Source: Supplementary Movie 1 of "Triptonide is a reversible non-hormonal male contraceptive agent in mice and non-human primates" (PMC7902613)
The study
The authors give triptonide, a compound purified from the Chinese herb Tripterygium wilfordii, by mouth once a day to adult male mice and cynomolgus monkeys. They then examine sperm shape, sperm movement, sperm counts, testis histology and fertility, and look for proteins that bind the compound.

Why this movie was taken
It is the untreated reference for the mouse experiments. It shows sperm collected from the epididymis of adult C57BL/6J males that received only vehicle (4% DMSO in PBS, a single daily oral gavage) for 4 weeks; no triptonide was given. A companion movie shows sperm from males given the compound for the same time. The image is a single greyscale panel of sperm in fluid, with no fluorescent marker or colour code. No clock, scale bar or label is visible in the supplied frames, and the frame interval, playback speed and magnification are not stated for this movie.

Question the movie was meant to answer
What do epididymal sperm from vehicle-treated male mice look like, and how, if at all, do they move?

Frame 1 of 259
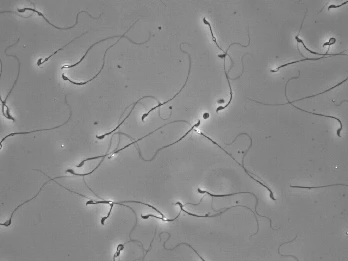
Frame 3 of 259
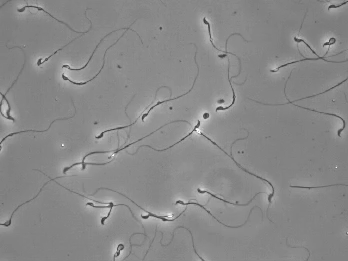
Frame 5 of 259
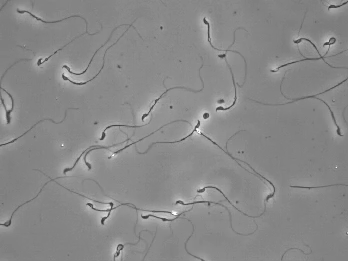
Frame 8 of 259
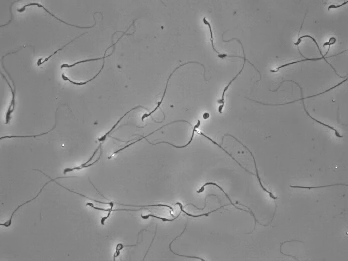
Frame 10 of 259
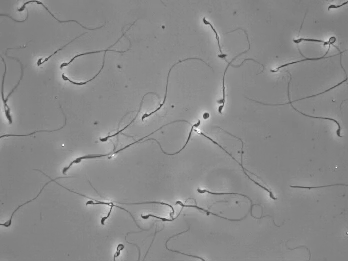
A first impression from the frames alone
Two tethered beaters turn counter-clockwise against the direction drift would swing their tails. Frames: the right-edge sperm's tail direction moves from up-left through left to down. The droplet-bearing sperm's goes from rightward to upward. Free specks drift mainly rightward. A passive head-pinned tail should swing toward pointing right; the right-edge tail first swung from up-left to left, and the other moved away from rightward, so for most of the turn neither behaves as a passive vane. Inference: the turning is active torque from an asymmetric beat. It has the same sense as the left-centre swimmer's curve, perhaps because these cells lie on the glass with the same head face down. The summary noted the turning but not its relation to drift, which argues against the simplest passive cause.

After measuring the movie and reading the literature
Two stuck mouse sperm pivot, not driven by drift
Two of eleven beating mouse sperm stuck to the glass by their heads slowly pivot counter-clockwise, mainly for reasons other than fluid drift and probably under their own tail beat, a behaviour described in mouse sperm in 2014.

Most sperm in this vehicle-control movie are stuck to the glass by the head and keep beating. The question was whether two of them turn under their own power.

Three limits come first. Flow right at the two heads could not be measured. My test for beat asymmetry was null over 35 pinned cells, though coarse. The hook-side test went against the finding.

The turning is real in 2 of 11 pinned beaters measured; eight hold direction within 17 degrees and one turns 38 degrees clockwise. The right-edge cell pivots steadily counter-clockwise by about 145-150 degrees, its tail passing from up-left through left to down. The droplet cell turns 80-98 degrees the same way, less steadily, and ends pointing up. Stuck specks do not move.

Drift is unlikely to be the main cause. Free specks move right and speed up two- to fourfold near frame 90. Immotile cells record this: nearly still before frame 90, then swinging clockwise. In frames 1-85 the two cells already turned at about 0.5 degrees per frame, and no other pinned beater exceeded 0.16. The right-edge cell turned at similar rates when rightward drift would oppose it and help it. Against this, its rate rose 40-65% later, and past 180 degrees its tail swings toward downstream, so drift may assist. The droplet cell lies across a neighbour's tail, so contact remains possible there. Active torque is the best explanation, stronger for the right-edge cell; its origin in an asymmetric waveform is inferred.

The claim that these cells share a head face with the left-centre swimmer fails. Both carry the hook on their left; the swimmer carries it on its right in readable frames yet also curves counter-clockwise. Across two recovered-male movies, three more cells pivoted counter-clockwise: one hook-left, away from drift, and two hook-right, toward it. Neither hook side, mean bend nor second harmonic predicts turning here.

The source paper does not discuss pivoting in the passages, Figs 1, 3 and 4, or supplements searched. The behaviour is already known: Babcock and colleagues (2014) reported that head-tethered mouse sperm spin about the attachment, in a sense set by which cheek faces down, while others do not spin. Saggiorato and colleagues measured active rotation of tethered human sperm. What is left is a drift comparison on two cells, which is ordinary. Exceptions to the 2014 rule are few and confounded by flow, contact and unknown optics.

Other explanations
1. Passive swing by drift as main driver: about 8% right-edge, 8% droplet. For: right-edge cell passes 180 deg and goes on toward downstream, faster after frame 90; p65 also turned after the drift rose. Against: early turning in slow drift with still vanes; droplet cell leaves the downstream direction in frames 25-70. As a late helper: likely.
2. Contact with a neighbour as main driver: about 25% for the droplet cell, whose neck crosses the angled cell's tail; about 2% for the right-edge cell, which is isolated.
3. Loose versus firm attachment: not exclusive; may explain why only 2 of 11 turn, but gives no direction; untested.
4. Tracking or stage artefact: <1%; turn visible by eye, stuck specks still.

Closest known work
Nearest: PMC4354980 (Babcock 2014), opened, passages read (its figures not seen). Mouse sperm tethered by the head rotate about the attachment ('spinning'); right cheek down gives CCW, left cheek down CW, and one shown cell reverses when it rolls; the face rule held without exception in >50 free circling cells; some tethered cells do not spin. Same: species, pivoting, mix of spinners and non-spinners. Left as new: only a drift comparison with immotile vanes, on two cells.
PMC5680276 (Saggiorato 2017), opened, passages read: tethered human sperm rotate about the head, rate set by the second harmonic of the beat (n = 35). Differs: human, mechanism measured; my coarse version of that test was null.
PMC4804285 (passive human sperm rheotaxis) and PMC8159377 (tethered mouse sperm energetics): abstracts only, not opened.

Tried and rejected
Hook side as predictor: main-movie hook-left cells +144, +80, -1, -7, -12, -38 deg; hook-right +4 to +17. Movies 10/11: hook-right l222 +49, g150 +51, a188 +17; hook-left n152 +60. Of 6 turning cells (>=25 deg) 5 go counter-clockwise: 3 hook-left, 2 hook-right; the clockwise one is hook-left. Rejected here.
Mean bend (outer minus inner angle): right edge +18.6, droplet -8.0, clockwise p65 +22.8; signs do not match.
Second harmonic and skew: null over 35 cells. Both turners share the sign of the sine term, but so do non-turners and the clockwise p65.
Rate = omega - k sin(angle): right edge 0.61±0.10, k 0.09±0.16; droplet 0.81±0.48, k 0.55±0.65, too noisy.
Movie 10 e268 had an early slope 0.56±0.21 but no lasting turn. Tracks j122, k184, m303 (jumps) and k256 (first-frame jump) were excluded.

